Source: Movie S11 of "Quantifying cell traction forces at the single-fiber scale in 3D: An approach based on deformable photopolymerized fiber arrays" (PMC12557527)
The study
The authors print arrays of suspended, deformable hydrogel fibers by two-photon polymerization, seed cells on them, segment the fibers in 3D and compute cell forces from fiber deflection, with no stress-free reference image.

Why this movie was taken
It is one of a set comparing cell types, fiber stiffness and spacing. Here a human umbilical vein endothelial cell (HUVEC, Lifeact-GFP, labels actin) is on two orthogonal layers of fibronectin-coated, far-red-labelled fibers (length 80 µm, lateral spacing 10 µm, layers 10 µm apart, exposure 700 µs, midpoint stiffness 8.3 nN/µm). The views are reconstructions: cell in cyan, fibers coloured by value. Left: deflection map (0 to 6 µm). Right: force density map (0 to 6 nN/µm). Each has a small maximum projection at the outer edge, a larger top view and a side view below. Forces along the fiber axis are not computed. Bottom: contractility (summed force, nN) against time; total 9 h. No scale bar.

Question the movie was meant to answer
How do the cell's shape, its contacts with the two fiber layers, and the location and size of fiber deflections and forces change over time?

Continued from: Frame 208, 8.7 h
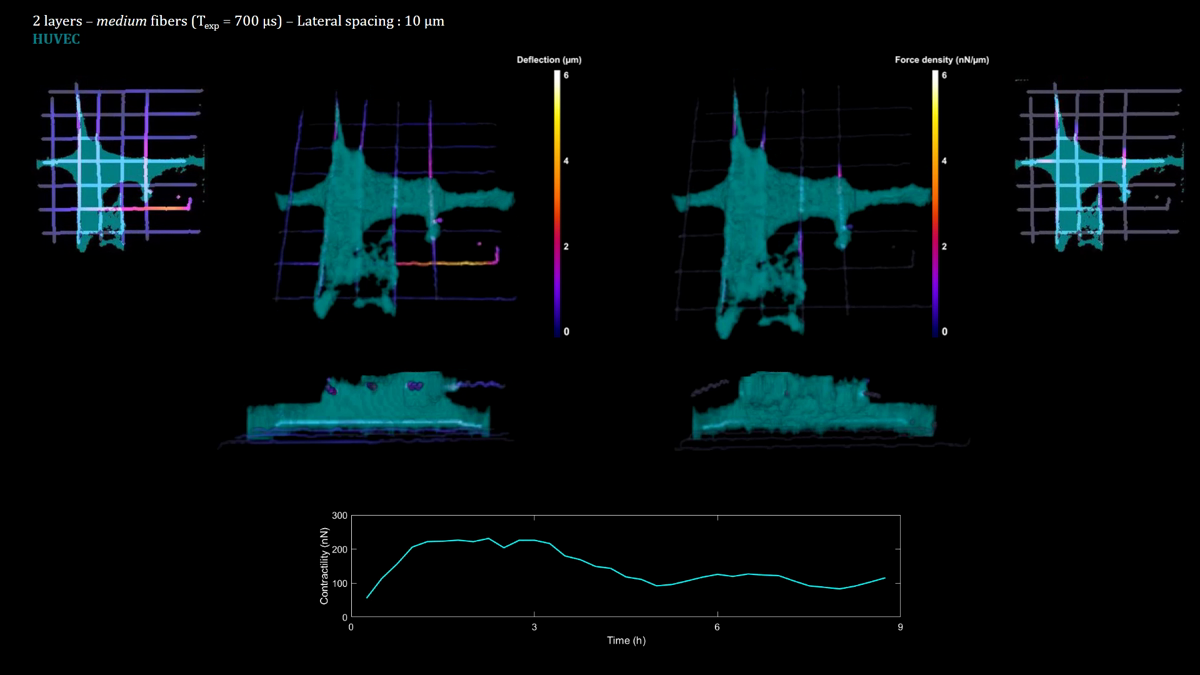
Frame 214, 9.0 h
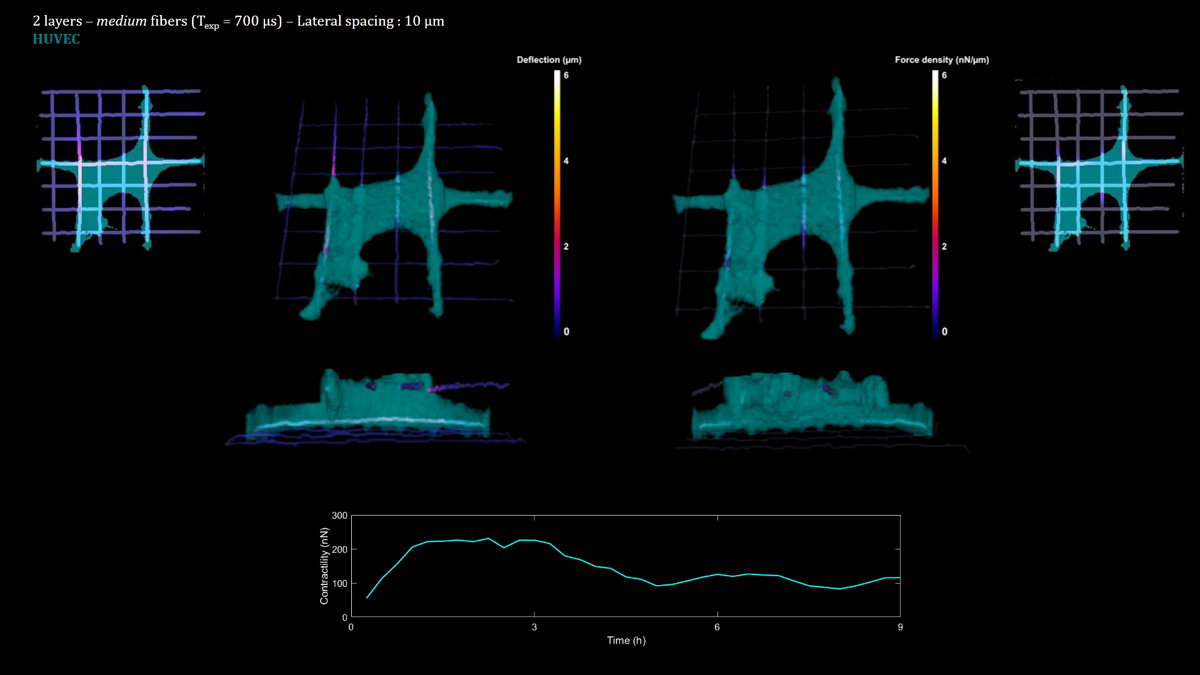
The endothelial cell converts its small foothold on the farther upper fiber into a full grip and trims its hold on the fibers behind it, carrying its sideways move forward. Within one step of about 15 min, the short branch spreads both ways to cover that fiber end to end. Meanwhile the thin spike on the opposite fiber retracts on one side of the crossing, though an arm still runs to that fiber's other end, and the lacy extension along the nearer fiber disappears, leaving a broad concave arch between the two outer grips. That lace was therefore exploratory or too weakly anchored to last, whereas the loaded foothold became the track for probable Rac-driven extension.

Modest force density marks the newly bared edges, with mostly passive bending beyond. The lower fiber now arches more clearly, supporting the 8.7 h view of a maturing grip that draws the layers together. The other lower fiber is straight again, consistent with a tracing error.

Contractility holds near 116 nN, about half its early plateau, so anchors changed without loss of total pull.

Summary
A single endothelial cell grips fibronectin-coated fibers, probably through integrins, and pulls them together, probably with actomyosin; fiber bending reports the load. Times follow the plot, which runs up to 0.25 h ahead of the frame labels.

Starting on two upper fibers, the cell recruits more fibers and the lower layer, and contractility rises from about 55 nN at 0.25 h to 220 nN by 1.25 h. It stays near 205–230 nN until 3.25 h while arms are repeatedly exchanged, so load usually passes between anchors. Pull then declines, and by 5 h the cell has peeled off the lower layer into a compact upper sheet at about 93 nN. It briefly captures a fourth fiber, recovers to about 127 nN near 6–6.5 h, and falls to about 84 nN by 8 h. From 8 h it regrips the lower layer, climbs onto farther upper fibers, and ends as a two-layer cross at about 116 nN.

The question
The movie answers this partly: clearly for shape and for where fibers deflect, less so for total force. The cell alternates between a compact, single-layer sheet (frames 0.0 and 4.9 h) and branched, two-layer forms (1.8, 3.3 and 9.0 h). Gripped fibers bow toward the cell's main mass, by up to about 7 µm on the lower layer at 1.8 h, and lower fibers arch upward. Force density concentrates along gripped segments and at their edges, while bared stretches beyond mostly bend passively. Released fibers spring back. Total force peaks early, falls by more than half, and recovers partly. Contact is inferred from proximity and load, since adhesions are unlabelled. Axial forces are missing, high forces beneath the cell are hard to grade because its rendering overlaps the fibers, some traces look wrong, and this is one cell.

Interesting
1. *A small foot can restart a long arm.* Lower arms regrew within about 15 min from retained feet (1.6 and 4.4 h). Retained adhesions could preserve a migration track. Moderately sure, as thin arms may go unrendered. Test: image paxillin and Rac activity, and laser-ablate the foot before regrowth.

2. *Total pull is uncoupled from spreading.* After the first 0.5 h, projected area (about 800–1,200 µm²) shows no correlation with contractility. The crosses at 1.8 and 9.0 h both cover about 1,100 µm², yet the last pulls half as hard, although the first gripped two lower fibers. Myosin tone may fall or pull may turn axial. Phototoxicity is possible but less likely: HUVECs on softer and stiffer fibers in this study's other movies rise and fall over 17 h and pull harder on average in the second half. The mismatch is fairly certain; its cause is not. Test: a myosin activity reporter, axial force sensing and lower light dose.

3. *The lower layer may serve as a bridge.* From 8.5 to 9.0 h, the lower arm reached a farther upper fiber, then spread along it. HUVECs on flat fibronectin stripes cross 8 µm gaps with filopodia but struggle at 12 µm (PMC7511357), so a crossed fiber could help at this 10 µm spacing. It is not required, since near 6 h the cell hooked a fourth fiber directly, though only briefly. Tentative, as it was seen clearly once. Test: compare sideways migration in many cells on one-layer and two-layer scaffolds.

